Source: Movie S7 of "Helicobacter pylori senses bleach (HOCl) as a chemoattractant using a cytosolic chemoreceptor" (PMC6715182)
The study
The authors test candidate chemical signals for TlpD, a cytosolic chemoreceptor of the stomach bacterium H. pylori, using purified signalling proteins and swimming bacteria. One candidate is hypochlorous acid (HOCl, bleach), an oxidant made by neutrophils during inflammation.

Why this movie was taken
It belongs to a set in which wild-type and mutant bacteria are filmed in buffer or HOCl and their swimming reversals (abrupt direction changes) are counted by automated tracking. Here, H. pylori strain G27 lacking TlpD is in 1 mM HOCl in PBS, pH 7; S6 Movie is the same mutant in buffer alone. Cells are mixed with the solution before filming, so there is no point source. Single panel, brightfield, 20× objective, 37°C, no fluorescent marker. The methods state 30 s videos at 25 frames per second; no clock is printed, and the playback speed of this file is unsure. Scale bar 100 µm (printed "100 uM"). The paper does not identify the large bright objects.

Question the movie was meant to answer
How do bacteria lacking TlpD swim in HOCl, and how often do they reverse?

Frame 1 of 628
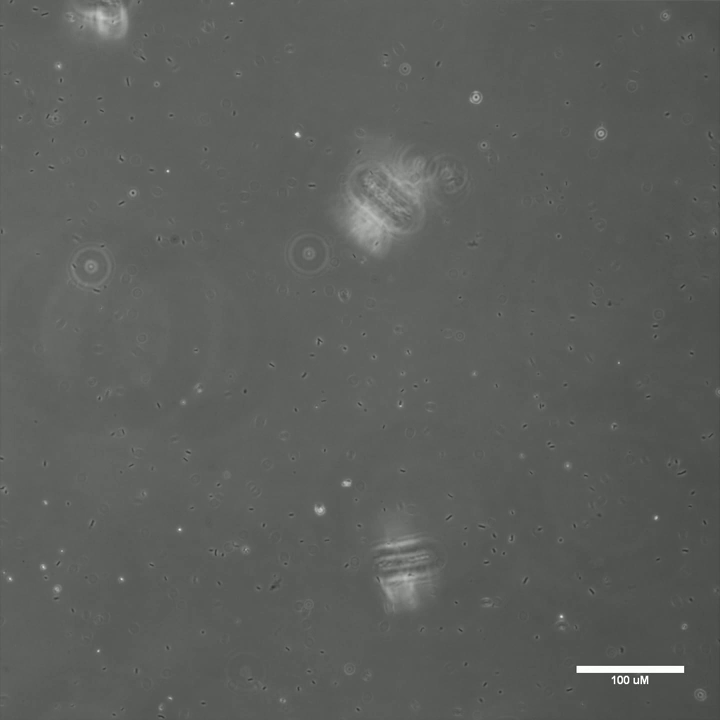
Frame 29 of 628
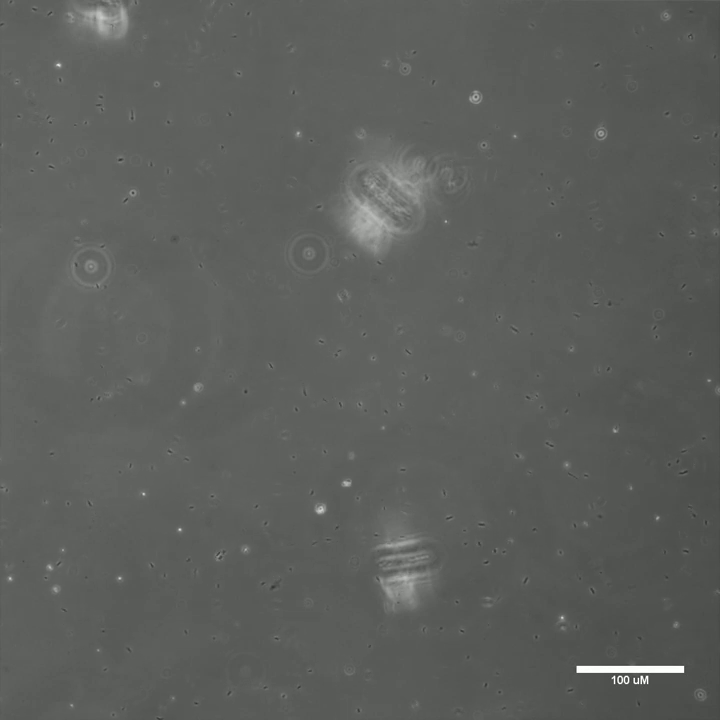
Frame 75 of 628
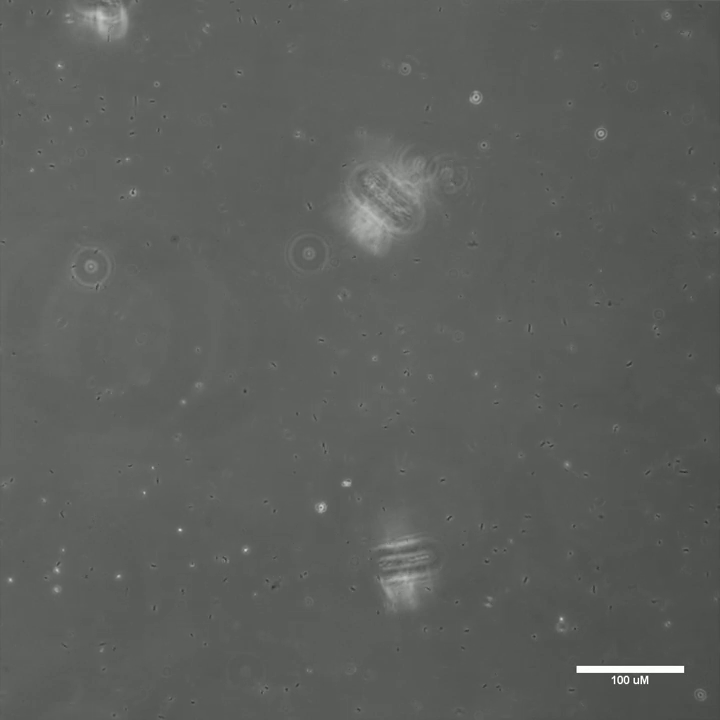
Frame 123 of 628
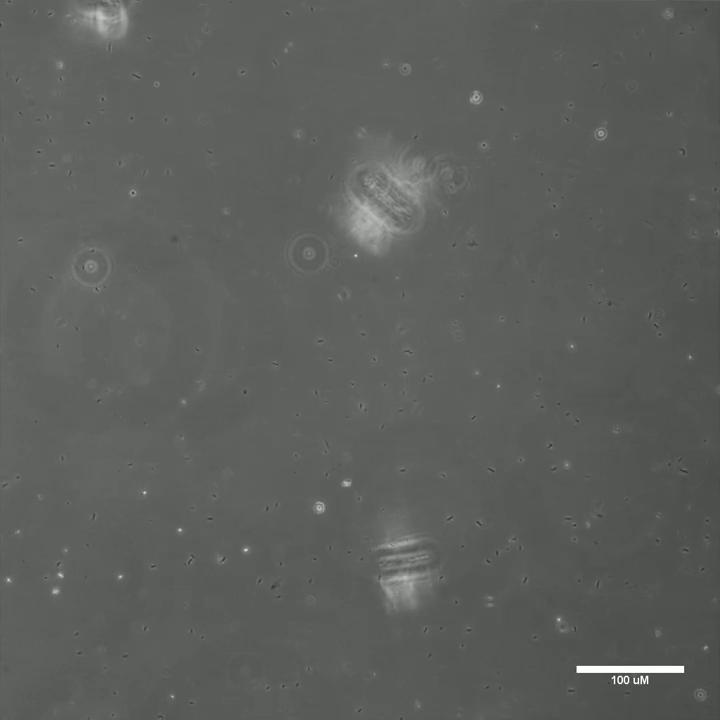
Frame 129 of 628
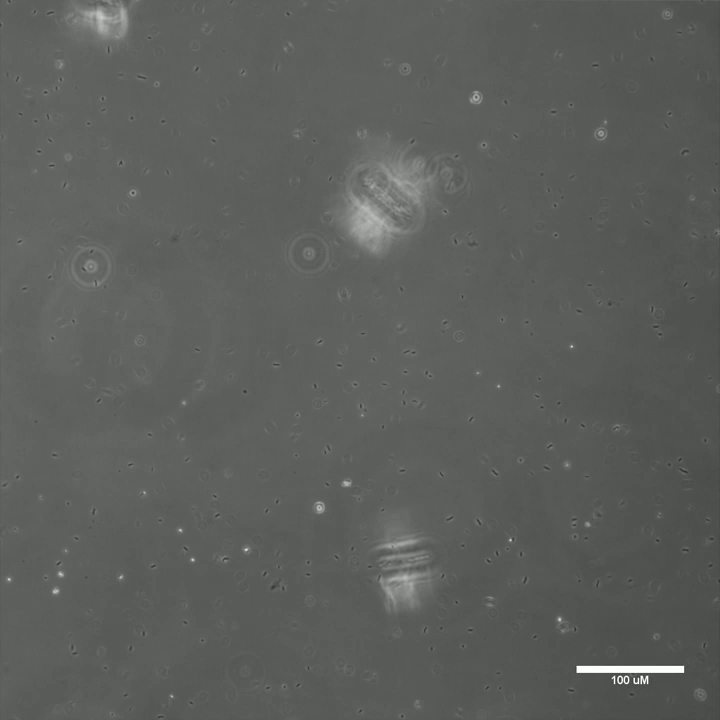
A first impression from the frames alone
Loss of TlpD itself nearly abolishes turn-backs, leaving little room to see an HOCl response. The automated search found five candidates in about 1,380 s of swimming here and three in about 560 s for the mutant in buffer, against 53 in about 800 s for wild type in buffer. One rod ran for about 20 s and 500 µm without turning back. TlpD may therefore set much of the baseline CheA activity. It also means that a mutant which does not respond cannot be told from one already at its floor. The method misses about half of turn-backs and the wild-type field is more crowded.

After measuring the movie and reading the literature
Bacteria without TlpD rarely turn back, with or without bleach
In the movies, stomach bacteria missing the sensor TlpD seldom turned back while swimming, even without bleach, so counting turn-backs leaves little room to see bleach lower them further; the paper reports the low rate and states this limit itself.

H. pylori turns back when phosphorylated signalling protein makes its flagellar motors reverse. The first reader proposed that losing TlpD nearly abolishes turn-backs even without HOCl, so the mutant cannot show a further decrease.

What could not be tested: there is one movie per condition, CheA activity is not visible, and no tlpD cells here were given another repellent first.

The observation holds. My tracker found 4 turn-backs in 736 s for the mutant in HOCl and 3 in 434 s in buffer, against 45 in 814 s for wild type in buffer. The chemotaxis-null cheA mutant gave none in 213 s; cells with TlpD as sole receptor gave 18 in 180 s. The order survived six rule settings. An earlier angle-only rule gave tlpD counts as high as wild type, but these were mostly cells swimming in circles.

Artefacts were checked. With tracks replayed backward, recall was 87% and 58% in the tlpD movies and 62% in wild type. Crowding does corrupt wild type: perhaps 10 to 15 of its 45 events look doubtful. Yet among cells with no neighbour within 10 px, wild type gave 17 in 375 s against 2 in 389 s and 2 in 638 s, and dense overlays produced few false events.

The explanation is ordinary: TlpD by default stimulates CheA, so deleting it removes reversal drive. This is the paper's own model. S2 Table gives 1.77 reversals per second for wild type, 0.53 for tlpD and 0.32 for cheA, plotted in Fig 5D-E, and cheA is called the false-positive rate. The text describes the very low tlpD baseline, credits two earlier studies, and says reversal counts are poor at showing further decreases near zero. The floor is not absolute: 250 µM HOCl lowered the mean to 0.38, marked significant. The paper also goes round the floor: tlpD cells did not gather at an HOCl source, tlpABC cells did.

One measurement went against the paper. My wild-type rate is higher in HOCl than in buffer, also in isolated cells, opposite to the published averages. With one clip each and a rule blind to rapid reversals, I do not claim it as biology.

Verdict: real in 2 of 2 tlpD movies, reasonably interpreted, and already plotted, tabulated and discussed in the source paper. Nothing new is left; low interest.

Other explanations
1. WT crowding makes false turn-backs. Contributes, but is not the main cause: some WT events are doubtful, yet the gap remains in isolated cells, 17 in 375 s against 2 in 389 s and 2 in 638 s, and dense overlays gave only 0.007-0.011/s. As main cause, about 0.03.
2. The detector misses tlpD turn-backs because cells are fast or circle. Against: recall 87% and 58%, against 62% in WT. Replay keeps speed and shape but not a real pause or a defocus at the turn. About 0.02.
3. Slide or surface condition rather than genotype. Circling has one common sense (61 of 69 fast turners in S7, 29 of 29 in S6), as for smooth swimmers near glass (inference). One movie per condition cannot exclude it, but the paper's triplicates (n = 1,285 and 839 tracks) show the same low rate. About 0.05.
4. Side effects of the deletion. tlpD cells in S6 are not slow (34.5 vs 16.0 µm/s); the paper acknowledges pleiotropy. A contribution is not excluded.

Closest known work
PMC6715182 (source; opened): same strain, same movies, same baseline and same stated limitation. What is left as new: nothing. Only the absolute scale differs, because my cusp rule needs about 0.5 s of run on both sides.
PMC4820699 (passages opened): under low energy TlpD mediates many stops and direction changes; same direction, but interaction-partner mutants in other conditions and no HOCl.
PMC13001251 (keyword read): no match for reversal, smooth or direction change.
PMC5245789 (opening of abstract only; not opened): TlpD as an acid sensor.
Collins and Schweinitzer papers: cited by the source for the low tlpD rate, not found in my searches and not read.

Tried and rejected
A first detector on absolute residuals timed out and gave hundreds of false events. An angle-only rule gave 64 (S7) and 23 (S6) events, a rate as high as WT; thumbnails of S7 and S6 showed mostly circles, so it was replaced by the cusp rule. The rule was thus changed after seeing tlpD events; the backward replay and cheA controls were run afterwards.
'HOCl changes tlpD turn-backs': 0.005 vs 0.007/s, p = 1, with power too low to see a fall.
Against the paper's averages: my WT rate is higher in HOCl than in buffer, 0.117 vs 0.055/s (p 4e-4), and still so in isolated cells, 0.176 vs 0.045/s, whereas S2 Table has 1.21 vs 1.77. One clip each, and my rule misses rapid reversals separated by less than about 0.5 s, so I do not treat it as a finding; it limits use of my absolute WT rates.

